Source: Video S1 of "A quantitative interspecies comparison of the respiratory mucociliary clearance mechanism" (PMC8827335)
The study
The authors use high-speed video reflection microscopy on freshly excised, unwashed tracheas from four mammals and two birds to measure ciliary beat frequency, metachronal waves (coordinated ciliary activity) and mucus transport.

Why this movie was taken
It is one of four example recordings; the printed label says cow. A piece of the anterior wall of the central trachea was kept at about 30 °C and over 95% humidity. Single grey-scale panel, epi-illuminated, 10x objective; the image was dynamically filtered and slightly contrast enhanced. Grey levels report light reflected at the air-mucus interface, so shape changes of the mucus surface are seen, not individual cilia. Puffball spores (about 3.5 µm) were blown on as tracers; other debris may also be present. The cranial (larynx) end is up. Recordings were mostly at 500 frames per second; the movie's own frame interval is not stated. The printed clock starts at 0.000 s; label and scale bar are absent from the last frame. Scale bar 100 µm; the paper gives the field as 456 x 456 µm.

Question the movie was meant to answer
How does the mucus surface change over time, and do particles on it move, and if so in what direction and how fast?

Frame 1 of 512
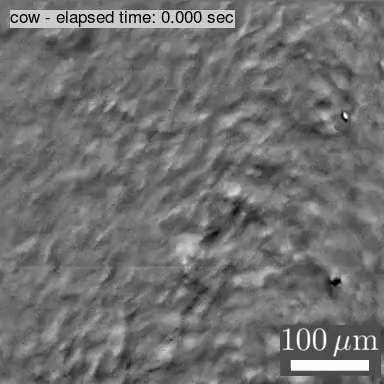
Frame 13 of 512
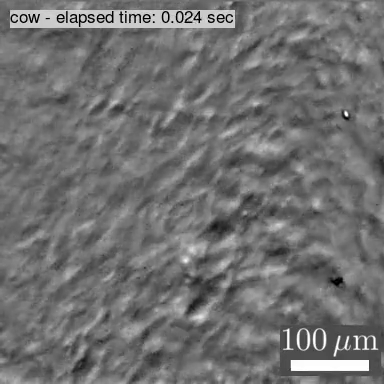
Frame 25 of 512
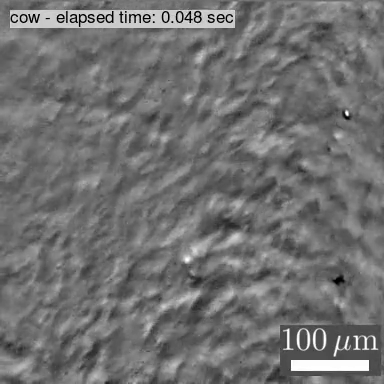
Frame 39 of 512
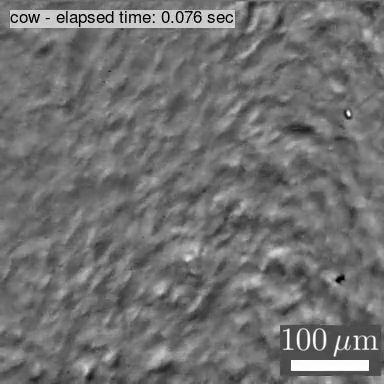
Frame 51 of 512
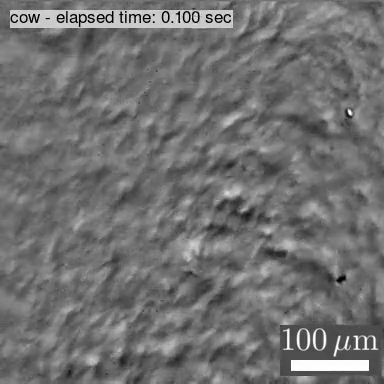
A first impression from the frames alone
A pulsing pale pad travels with the mucus, while most pulsing is anchored to the epithelium. Frames: a pale patch beside the spot is present at frames 1, 51 and 103, weak at 25 and 73, and appears again near 248, 289-292, 336-350, 394, 438-452 and 491-496. From 289 to about 491-511 it shifts cranially and sideways with the strand, at roughly the mucus speed by eye. It therefore brightens in step with the beat yet appears to be carried along. The summary describes pulsing as fixed to tissue sites. Inference: a stiffer, thicker or differently curved piece of mucus may turn the push of whichever cilia lie beneath it into a larger tilt. That would make the moving mucus a local amplifier of the ciliary signal, and would also bias beat maps made from surface reflection. Sparse sampling and identity across beats are the weak points.

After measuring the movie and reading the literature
One travelling mucus lump mutes the beat signal
In one cow trachea movie, a pale patch beside a curved strand does ride along with the mucus, but it is a steady bright slope, and the beat signal seen at the surface drops by about a third where this one lump passes instead of being amplified.

The first reader saw a pale patch beside a curved strand brighten with the beat while moving with the mucus, and proposed that moving mucus amplifies the ciliary signal. My contrary finding, a local loss of signal, rests on one lump in one movie: none of nine other particles showed it outside the particle's own core.

The travelling part is right. Spot, strand and pad move together at 62 um/s, the speed of a bright tracer in the same field. The pulsing is overstated. In the frame that moves with the mucus, the pad is a steady bright slope above a dark one, above background in 511 of 511 frames and almost as bright in the frames listed as weak (25, 73) as in those listed as present. A real modulation sits on it, clearer later on, but its beat-band power is ordinary (29th percentile).

Part of the impression comes from processing. Every pixel has nearly the same mean over the movie, so a temporal mean was subtracted; the paper says only 'dynamically filtered'. A constant pad passed through that filter gives much of the mid-movie dimming and the dark lobes ahead of it early and behind it late.

The amplifier idea fails. Comparing each tissue site with itself, beat amplitude is 0.655 of normal while the lump is overhead, below 317 of 317 overlapping and 67 of 67 coarse-grid controls. Tissue ahead falls when the lump arrives and tissue behind recovers when it leaves. A synthetic constant pad makes no such drop; an imposed travelling gain of 0.6 does. The pad taken alone is not decisive (0.71, 7th percentile), and a ring at 25-35 px is slightly high (1.12, 94th percentile).

The effect does not generalise. Same-site ratios around two cow, two turkey and five sheep particles run from 0.76 to 1.11, all within control limits; one turkey core is low and one sheep core high. Pig could not be tested.

The cause is untested. Thicker or stiffer mucus is plausible because near-flat parts of the zone are also reduced (0.64) and nothing saturates. Against it, moderate bright slopes are reduced less and in-plane oscillation is not clearly lower, so an optical cause remains open. The principle is known: a 2026 paper on the same technique reports that thicker mucus weakens or hides surface modulation. What is left is one measured example of a passing, recovering loss on trachea, a modest caution for reflection-based beat maps. More lumps and optical coherence tomography are needed.

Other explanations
1. Travelling amplifier (first reader): predicts a ratio above 1; found 0.655 for the zone, 0.71 for the pad. The 1.12 rim at 25-35 px is the only leaning toward it, 94th percentile. Probability 0.03.
2. Pads fixed to tissue and lit in turn as the strand passes: against it, one pad persists in the co-moving mean and is above background in all 511 frames. Its modulation may well come from local cilia. As an account of the pad, 0.03.
3. The deficit is purely optical (slope-dependent reflectance, or the lump's own reflection masking the surface): against it, near-flat parts are reduced and nothing clips; not excluded without surface height. 0.35.
4. Filter or demodulation artefact: synthetic constant pad leaves ratios unchanged; lab-frame demodulation gives 0.69. 0.03.
5. Chance pattern of beat strength in space and time: same tissue falls and recovers, below 67 of 67 coarse-grid controls, but this is one event that was looked at because it was conspicuous. 0.07.

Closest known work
Nearest: PMC13672628 (opened in passages; Schneiter and colleagues, 2026, human nasal cultures): shallow mucus is modulated more strongly, dynamics look blurred under thicker mucus, cilia are not reliably detected under thick droplets, and spatial correlation at a location changes as thinner or thicker mucus passes over. Same technique and principle. What is left: a same-site before/during/after amplitude for one lump on excised trachea.
PMC5596833 (opened in passages): transported mucus bundles 20-30 um wide on piglet trachea; no beat amplitude.
PMC8827335 (source, opened): see above.
PMC10661087, PMC9060506, PMC8620232 (not opened, abstracts only): mucus strands, threads and transport.

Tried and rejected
Amplifier test by co-moving beat power: pad ordinary. Strongest beat site near the strand against 216 control areas: 34th percentile. Beat-map correlation over time: whole-field match peaks at zero displacement (0.18 against 0.03 at mucus displacement; injected co-moving gain peaks at mucus displacement, 0.52), so beat structure there is mostly tissue-fixed; the small strand window is ambiguous (peaks of 0.12 at zero and 0.10 at 1.25 of mucus displacement). Generality of the mute across debris: rejected, 0 of 9 other particles. My earlier use of low beat power at turkey flanks (0th and 5th percentile) as support is withdrawn: the same-site test there gives 0.92 and 1.11 at 5-15 px. In-plane oscillation: inconclusive. No near-duplicate frames. Whole-field velocity search failed; a check gave no output and was replaced by checks.

